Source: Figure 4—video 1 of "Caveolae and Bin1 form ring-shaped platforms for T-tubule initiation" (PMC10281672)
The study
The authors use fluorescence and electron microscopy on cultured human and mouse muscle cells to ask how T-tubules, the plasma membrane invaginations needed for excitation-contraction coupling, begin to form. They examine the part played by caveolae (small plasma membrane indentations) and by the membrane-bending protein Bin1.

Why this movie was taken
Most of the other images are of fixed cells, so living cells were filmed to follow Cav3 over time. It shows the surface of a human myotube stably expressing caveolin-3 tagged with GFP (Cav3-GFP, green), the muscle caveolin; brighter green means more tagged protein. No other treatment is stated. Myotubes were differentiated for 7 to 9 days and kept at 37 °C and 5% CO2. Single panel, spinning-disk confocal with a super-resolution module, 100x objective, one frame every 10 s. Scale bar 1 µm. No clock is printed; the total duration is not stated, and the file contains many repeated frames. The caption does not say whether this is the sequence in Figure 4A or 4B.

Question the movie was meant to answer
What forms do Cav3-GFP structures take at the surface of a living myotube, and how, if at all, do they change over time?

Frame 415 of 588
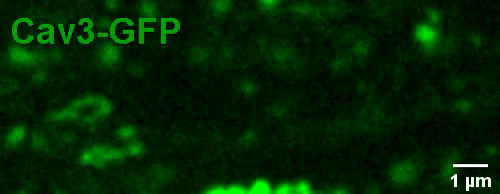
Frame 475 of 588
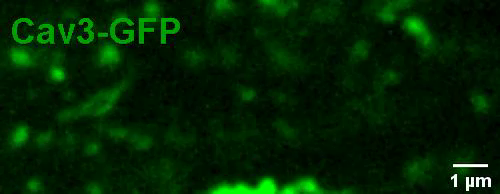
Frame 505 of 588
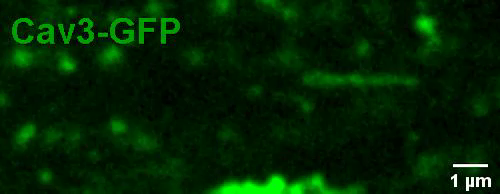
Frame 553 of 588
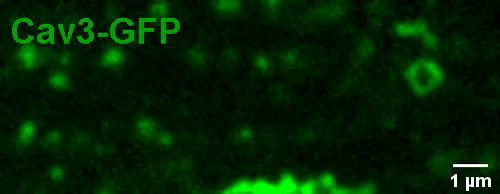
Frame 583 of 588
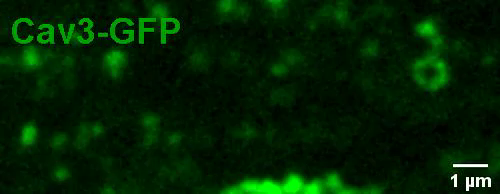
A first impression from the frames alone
A Cav3 ring leaves its site, travels several micrometres as a tubule, and becomes a ring again. Seen: the stretched ring gathers a dense bead at one end (483), becomes a thin strand nearly 5 µm long (499), advances along its own axis (505), reopens as a loop with a leading tail (516, 533) and closes into a ring about 1 µm across (549-583). The notes found its summed signal similar before and after the move. Known: caveola clusters at the plasma membrane are mostly static, and Cav3 rings in muscle are usually discussed as surface structures. Inference: at least some rings may be mobile, tubule-forming membrane carriers pulled by motors, so a ring in a fixed cell need not be a site where a T-tubule starts.

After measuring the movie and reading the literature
A muscle caveolin ring stretches, travels and re-forms
In one living muscle cell, one ring containing the membrane protein caveolin-3, of the kind proposed as a starting point for T-tubules, stretched into a thread, moved about 9 µm in about 90 seconds and became a ring again with roughly similar total fluorescence; what moved it was not tested.

What drove this event, and whether the membrane stayed open to the outside, is untested: there is no microtubule label, drug, depth, surface-access test or photoconversion, and none can be added to these files. What follows is one event.

Caveolin-3 rings at the myotube surface have been proposed as platforms from which T-tubules begin. In this movie one such ring, of four large assemblies I could pick out, leaves its place and becomes a ring elsewhere. None does so in three other live movies, which are shorter and tightly cropped.

For most of the recording the assembly stays near one place, opening from a bright oval into a ring. At about time point 22 a tubule tip advances at 48 nm/s over 40 s, close to the paper's 45.7 ± 22 nm/s. Figure 4A appears to show this extension and ends at the longest tubule. In the movie the tubule then shortens and the ring returns.

Later, at frame 483, a bead gathers at one end. The ring thins, its rear lets go, and a thread about 5 µm long runs along the myotube axis with steps up to about 0.3 µm/s. It pauses or slips back while a loop opens at its rear, runs again and closes into a ring. It has moved about 9 µm in about 90 s.

Is it one object? Successive outlines overlap. The old site falls to background; the new site is dark until arrival. Summed signal is 79,100 ± 6,800 before, 92,400 ± 8,800 during and 82,600 ± 5,100 after. This is similar, not exactly conserved: it is 17% higher while moving, under a lower mask threshold, and boxes over static structures vary about two-fold. With 10 s gaps, identity is very likely rather than proven.

A second assembly leaves in the same movie, but its signal roughly halves between masks and it is lost, so I do not count it. In the other Cav3 movie a ring stretches once and rebounds.

A leading front, thinning, directed runs and recoil suggest pulling from inside, which is inference. The nearest parallel to the motion is Rab10 tubules travelling along microtubules in macrophages; early zebrafish T-tubules are also described as dynamic endocytic tubules. A surface-connected ring that slides, or a vacuole favoured by Cav3-GFP expression, remains possible.

The source paper reports moving structures and emerging tubules. In the text and live-imaging figures I opened I found no retraction or whole-ring relocation; author response image 1 and the review letters were not read. The caution is narrow: this Cav3-GFP ring was mobile and reversible, so a ring with a tubule is not by itself proof of a T-tubule being born.

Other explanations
1. Plasma-membrane-connected ring or tubule sliding laterally while pulled from inside (about 25%). For: the paper places rings at the surface and finds Bin1 tubules in contact with the medium. Against: about 9 µm with full change of shape and nothing seen left behind; not excludable here.
2. Two objects, one leaving focus as another enters (about 10%). For: 10 s sampling, large steps at u81-u84, variable signal. Against: overlap at every step and similar signal.
3. Long pre-existing surface tubule passing through focus (about 4%). Against: both ends are seen, the rear clears the track, and length rises from 2 to about 5 and falls to 1.3 µm.
4. Drift, contraction or splicing (under 2%). Against: checks.
5. An overexpression compartment (Cav3-GFP endosome or vacuole) rather than a ring of caveolae (about 45%; concerns what the ring is, so it overlaps the others). For: tagged stable expression; overexpressed Cav1-GFP is reported as highly mobile (PMC7939723). Against: nothing decisive.

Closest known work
Nearest: PMC10281672 (opened), the source. Same: this movie, ring-to-tubule extension, structure speed. New here: the extension retracts, and the same ring later relocates whole and becomes a ring again.
PMC8203412 (opened at passages): macrophage premacropinosomes become long Rab10 tubules moving along microtubules, vectorial movement disturbed by nocodazole. Same: round compartment becomes a travelling tubule. Differs: cell, marker, no return to a ring in the passages read.
PMC7381618 (opened at passages): zebrafish, dynamic endocytic tubules at transient sarcolemmal sites, later captured. Same: early T-system membrane is dynamic. Differs: no Cav3 ring that travels.
PMC10281668 (opened at passages): Insight on the source; rings as origin of tubules.
PMC7939723 (opened at passages): review; most caveolae immobile, some motile, overexpressed Cav1-GFP highly mobile. Differs: not micrometre rings.
PMC3531403, PMC8800513: search openings only; Cav1 vesicle traffic.

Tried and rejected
Drift and splicing rejected; phase correlation on the patch containing the label locked on the text and the long-interval shifts were unstable, so neither is used. Masks in checks truncated the object and showed a false signal loss; replaced by a check. A check printed nothing. A second assembly leaves its site at u76-u78 with apparent steps of about 280 and 216 nm/s, but its summed signal goes 116,400 to 63,800 to 58,700; the first mask probably includes neighbours and the object is then lost, so it is not counted as a repeat. A small right-edge ring moves in the kymograph but was not tracked. The top-right assembly lengthens and shortens without leaving (by eye).

